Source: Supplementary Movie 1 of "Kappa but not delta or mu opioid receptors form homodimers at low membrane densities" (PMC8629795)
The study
The authors use live-cell fluorescence imaging at several membrane densities to ask whether delta, kappa and mu opioid receptors (OR) exist as monomers or dimers in the plasma membrane of CHO cells.

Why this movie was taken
It is an example of conventional dual-colour single-molecule imaging, done in cells chosen for low surface expression (below 5 receptors per square µm). The cell co-expresses one opioid receptor in two versions: OR-GFP (green) and SNAP-tagged OR labelled with the orange-red dye DY-549P1 (SNAP549-OR, shown red). Green and red signals at the same place appear yellow. The caption does not say which of the three receptors is shown. Total internal reflection illumination, alternating 488 and 561 nm excitation; single panel. The printed clock runs from 30 to 1440 ms over 48 frames, about 30 ms apart. Scale bar 5 µm. The fluorescent labels can photobleach during recording.

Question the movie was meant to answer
How are individual green- and red-labelled receptors distributed in the membrane, how do they move, and how often and for how long do the two colours coincide?

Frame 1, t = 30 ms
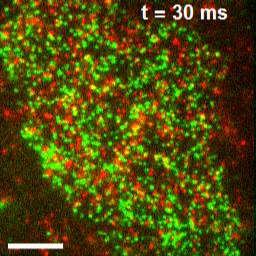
Opioid receptors are seven-helix proteins that span the plasma membrane and, when an agonist binds, activate Gi/o proteins on its inner face. They also diffuse sideways in the bilayer, so two receptors can meet, and may either part at once or hold together as a dimer. This CHO cell makes a single opioid receptor type in two tagged forms, OR-GFP and SNAP549-OR. A bound mixed pair should show both labels together and move as one, whereas receptors that merely pass each other should separate within a few frames. Same-label pairs would escape this test.

At the start, both forms populate the basal membrane next to the glass as many separate puncta, many probably single receptors, intermixed without obvious segregation into different regions. OR-GFP looks denser in some patches, notably along one cell margin, which could reflect local crowding, membrane folds or closely apposed membrane. Scattered SNAP549 spots beyond the cell edge are probably dye stuck to the glass, so not every such spot need be a receptor.

Some puncta carry both labels, but at this density diffraction-blurred spots must often overlap by chance. One frame therefore cannot separate dimers from neighbours; how long they stay together and whether they move together can.

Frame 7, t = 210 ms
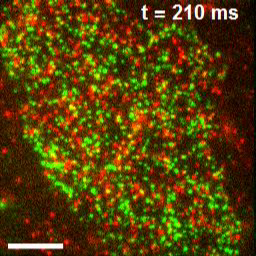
Individual opioid receptors differ widely in how fast they move: within 180 ms only about half of the SNAP549-OR puncta and somewhat fewer OR-GFP puncta can still be followed, most of them shifted by less than 0.35 µm, while the others have moved on, merged with neighbours or dimmed. That is a partial reshuffle with a sizeable slow fraction. In other CHO cells, mu receptors were about one-fifth virtually immobile, one-third hindered and one-third freely diffusing (PMC7125027). Any two puncta lie only about 0.3 µm apart here, so even modest diffusion makes chance meetings frequent.

Coincidences differ in how long they last. A bright elongated double-labelled spot in the cell interior has largely lost its joint signal, consistent with partners parting or one label bleaching. A compact one nearer the left margin stays double-labelled while shifting only slightly, which could be a bound pair or slow, crowded neighbours.

At that margin, a dense OR-GFP patch thins while streaks persist along the edge, probably following membrane ridges or folds. OR-GFP also dims across the whole cell, so bleaching may account for much of the thinning. Several SNAP549 spots outside the cell barely move, supporting dye stuck to the glass.

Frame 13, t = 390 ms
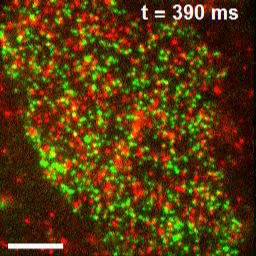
Opioid receptors keep diffusing and changing neighbours, but a slow fraction remains: again about half of the SNAP549-OR and rather fewer OR-GFP puncta can be followed across the interval, and the rest cannot. Several SNAP549 spots on the glass stay put, so the changes reflect movement in the cell rather than stage drift.

Against this turnover, some larger assemblies persist. In the cell interior, an elongated SNAP549-rich patch about 2.5 µm long, present since the first frame, holds its place while its OR-GFP overlap largely disappears. OR-GFP there drops from slightly above to slightly below the cell average, so the loss outpaces whole-cell dimming and some OR-GFP probably moved off. Either way, the lasting patch is not by itself evidence of lasting mixed dimers. It is too large to be a single receptor pair, and could be receptors crowded on a membrane fold or in a compartment just beneath the membrane.

Nearby, several OR-GFP spots give way to one compact bright punctum, which could be receptors converging or simply overlapping. Along the left margin, OR-GFP streaks shorten and break into clumps, so receptors there rearrange too, though the margin stays enriched.

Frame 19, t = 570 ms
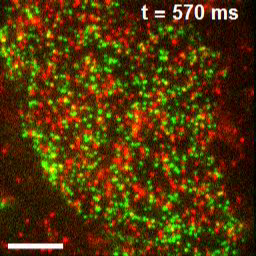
Opioid receptors make contacts here that often last less than the interval between these notes. The compact OR-GFP punctum in the cell interior, which I suggested might be converging receptors, breaks into several dimmer spots within about 30-60 ms. That fits brief overlap better than a stable assembly. A bright OR-GFP spot is back at nearly the same place by 570 ms, so this membrane patch may slow or briefly confine receptors, though chance return is also possible. Small double-labelled puncta nearby also come and go, and few can be followed with confidence, as expected if many coincidences are passing encounters. Brief dimers would look similar, so this does not rule them out.

The elongated SNAP549-rich patch stays put, with OR-GFP spots changing around it, which supports a fixed fold or compartment rather than a diffusing receptor pair. The left margin also remains OR-GFP-rich while its clumps change shape, so the enrichment outlasts local receptor arrangements.

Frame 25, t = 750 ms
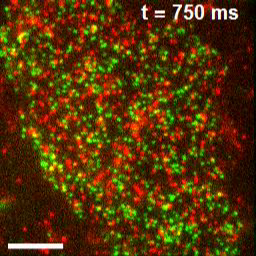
Opioid receptors at the GFP-rich left margin keep moving about as much as those elsewhere, so slower diffusion is not an obvious reason for their enrichment. Those that can be followed shift by about 0.16 µm in 90 ms both there and in the interior. Extra membrane in a fold, or closer contact with the glass, would explain the excess better. The dense patch loses its lower part within about 90 ms and resolves into a few compact puncta, some double-labelled, that then stay nearly in place until 750 ms. These few receptors are probably held individually. Lasting overlap in such a crowded place is weak evidence for dimers, because the partners do not visibly travel together.

In the interior, many small puncta keep changing neighbours and few double-labelled ones can be followed across the interval, which fits brief encounters. The site where an OR-GFP spot reappeared disperses, brightens again near 690 ms, then breaks up, and now SNAP549-OR signal rises there too. Repeated return favours local trapping over one chance return, and a trap that can hold both forms would produce coincidences without any binding between them. The SNAP549-rich patch still holds its place.

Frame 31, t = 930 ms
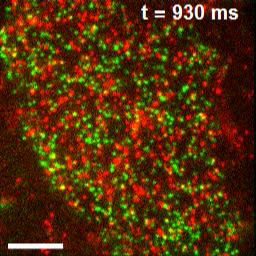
Opioid receptors keep gathering and parting without an evident build-up of mixed pairs. In the cell interior, an OR-GFP group thins near 840 ms, then forms a row about 2.5 µm long by 900 ms that is still recognisable at 930 ms. The brighter end of the row lies on the site where OR-GFP kept returning earlier, so receptors are probably held or slowed at that spot, while the rest of the row could be a chance alignment or receptors along a membrane ridge. The SNAP549-OR signal that had joined the site fades by about 870 ms while OR-GFP stays, so the mixed overlap there was temporary. GFP-GFP contacts would escape this test. A line of SNAP549-OR puncta likewise stands out around 810-870 ms and then partly breaks up.

At the left margin, the compact OR-GFP puncta regroup into a denser streak by 810 ms and separate again, so receptors there still rearrange. Two double-labelled puncta, one among these and one lower on the margin, stay almost in place throughout. Each could be a bound pair or slowed neighbours, as the labels do not travel far enough to show co-movement. The interior SNAP549-rich patch still persists.

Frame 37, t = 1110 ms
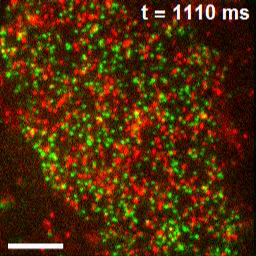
Opioid receptors here span a range from mobile to nearly fixed, and the nearly fixed ones do not consistently carry both labels. The interior OR-GFP row loosens after 930 ms, but the compact spot at its end, on the site where OR-GFP kept returning, can be found at almost the same place through to 1110 ms. At least one receptor, or a small group, is probably held there. SNAP549-OR does not visibly join it for long, so this is not evidence of a mixed dimer, though GFP-GFP pairing stays hidden.

The upper double-labelled punctum on the left margin, which had kept both labels for hundreds of milliseconds, loses its SNAP549 signal between about 1020 and 1110 ms while its OR-GFP stays bright. The partner may have left or its dye bleached. Two neighbours held at one edge site remain as likely as a dimer.

A diagonal SNAP549 streak about 1.7 µm long, the surviving part of the earlier line of puncta, holds its place and gains no lasting OR-GFP signal. It could be slow receptors along a fold or in a compartment near the membrane. The larger SNAP549-rich patch also persists while overlapping OR-GFP changes. Many small puncta elsewhere keep changing neighbours, so many coincidences still look like passing encounters.

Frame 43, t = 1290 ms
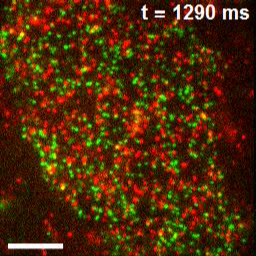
Many opioid receptors keep swapping neighbours, but one coincidence lasts unusually long. The double-labelled punctum low on the left margin, first noted before 930 ms, can be found throughout this interval and is compact at 1290 ms. A bound OR-GFP/SNAP549-OR pair could do this, but so could several receptors held at one edge structure. With almost no displacement, it still fails the co-movement test.

Immobility and double labelling remain separable. A SNAP549 cluster in the lower interior stays fixed without lasting OR-GFP, while a nearby OR-GFP group gains SNAP549 overlap around 1200-1260 ms and then loses much of it. Slowed receptors therefore need not be mixed dimers. Along the lower left edge, OR-GFP puncta form a loose row by about 1170 ms and keep rearranging, probably as receptors diffuse along the margin.

The diagonal SNAP549 streak survives to about 1260 ms, then shortens and splits into spots by 1290 ms. SNAP549 signal across the cell is nearly steady, so receptors dispersing from a temporary alignment seem likelier than bleaching, though single dyes could still have gone dark.

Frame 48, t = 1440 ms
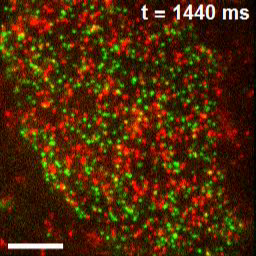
Opioid receptors end the recording still mixing, and the best candidate for a lasting mixed pair now looks less secure. The double-labelled punctum low on the left margin loses its compact overlap near 1350 ms, regains it by 1380-1410 ms, and is mostly SNAP549-OR at 1440 ms. Receptors trading places at one confining edge site would explain this better than a single stable pair, although label flicker could contribute. Just above it, a mixed cluster resolves into a SNAP549-OR core with OR-GFP puncta beside it.

Another double-labelled spot, in the interior, stays in place throughout, but without shared travel it cannot be called a dimer. Two nearby SNAP549-OR spots and a short OR-GFP group are equally stationary without lasting partners, so slowing does not require mixed pairing. The SNAP549-rich patch also persists. Overall, the movie favours mostly transient coincidences, without excluding short-lived dimers, hidden same-label pairs or a few lasting mixed ones.

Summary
Opioid receptors diffuse laterally in the CHO plasma membrane, so they can meet and either separate or remain bound. At 30 ms, OR-GFP and SNAP549-OR are intermixed at about 1.5 puncta per µm² each. Turnover is partial: 180 ms later a same-label punctum lies within 0.18 µm of 43-48% of starting positions (about 10% expected by chance), and after 1.2 s of only 20-26%. The cell outline stays put.

Some receptors move much less. A SNAP549-rich patch about 2.5 µm long holds its place from 30 to 1440 ms while the overlapping OR-GFP changes. The left margin stays about 1.5 times richer in OR-GFP than the cell average as its receptors rearrange. One double-labelled punctum there keeps both labels for hundreds of milliseconds, then loses SNAP549 between 1020 and 1110 ms. Another, lower down, separates and rejoins between 1350 and 1410 ms and is mostly SNAP549-OR at 1440 ms.

OR-GFP signal falls by nearly half while SNAP549-OR stays nearly steady. GFP bleaching is the likely cause, so fewer mixed spots late on need not mean that pairs separated.

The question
The movie answers partly. Both forms are spread across the basal membrane, intermixed but uneven. Receptors that can be followed have a median diffusion coefficient near 0.05 µm² per second, a figure biased toward slow ones, with some nearly fixed.

About 30% of SNAP549-OR puncta have an OR-GFP punctum within 0.18 µm, twice the roughly 15% found when one label is shifted as a chance control. The movie's coarse colour encoding could produce much of that excess. Coincidences are mostly brief: about two-thirds last a single 30-ms frame and over 90% end within 150 ms, partly because spots are missed or dim. A few last hundreds of milliseconds, nearly all at fixed sites. One mixed spot drifted about 0.4 µm with both labels over some 400 ms, too little in this crowd to establish shared travel.

In one sparser companion recording of opioid receptors, overlap was indistinguishable from chance, as it was for the PDGFR transmembrane comparison. Mostly transient encounters between largely separate receptors fit best. Earlier work likewise found more than 95% of mu receptors monomeric at low density, with rare dimers lasting about 1.8 s (PMC7125027). Such dimers could outlast this movie, and same-label pairs are invisible, so this movie alone gives no monomer-dimer verdict.

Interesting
First, an interior site carries OR-GFP in about 90% of frames but SNAP549-OR in only about a fifth, mainly around 630-800 ms. It is one of dozens of such sites. It could be a clathrin-coated pit, a cytoskeletal trap or a vesicle just beneath the membrane. I am fairly sure the site recurs, but not that the same receptors stay. Most mu-receptor encounters in other CHO cells lay outside clathrin-coated pits (PMC7125027). Clathrin co-imaging and actin disruption would help separate these.

Second, the left margin is OR-GFP-rich throughout, whereas the central patch is SNAP549-rich. The same receptor should mix similarly, so the tags may report different pools: GFP marks internal receptors too, while SNAP labelling may be restricted to the surface. This is a moderately confident guess. Swapping tags, quenching surface dye and adding a membrane marker would test it.

Third, an OR-GFP-rich area near the lower edge, roughly 2-3 µm across, stays about 1.5 times the cell average while its spots rearrange, appearing loosely ring-like at 1110 ms. It could be a fold or closer membrane-glass contact, although SNAP549-OR is not enriched there. The ring may be chance. Interference reflection imaging and longer single-receptor tracks would distinguish contact from confinement.

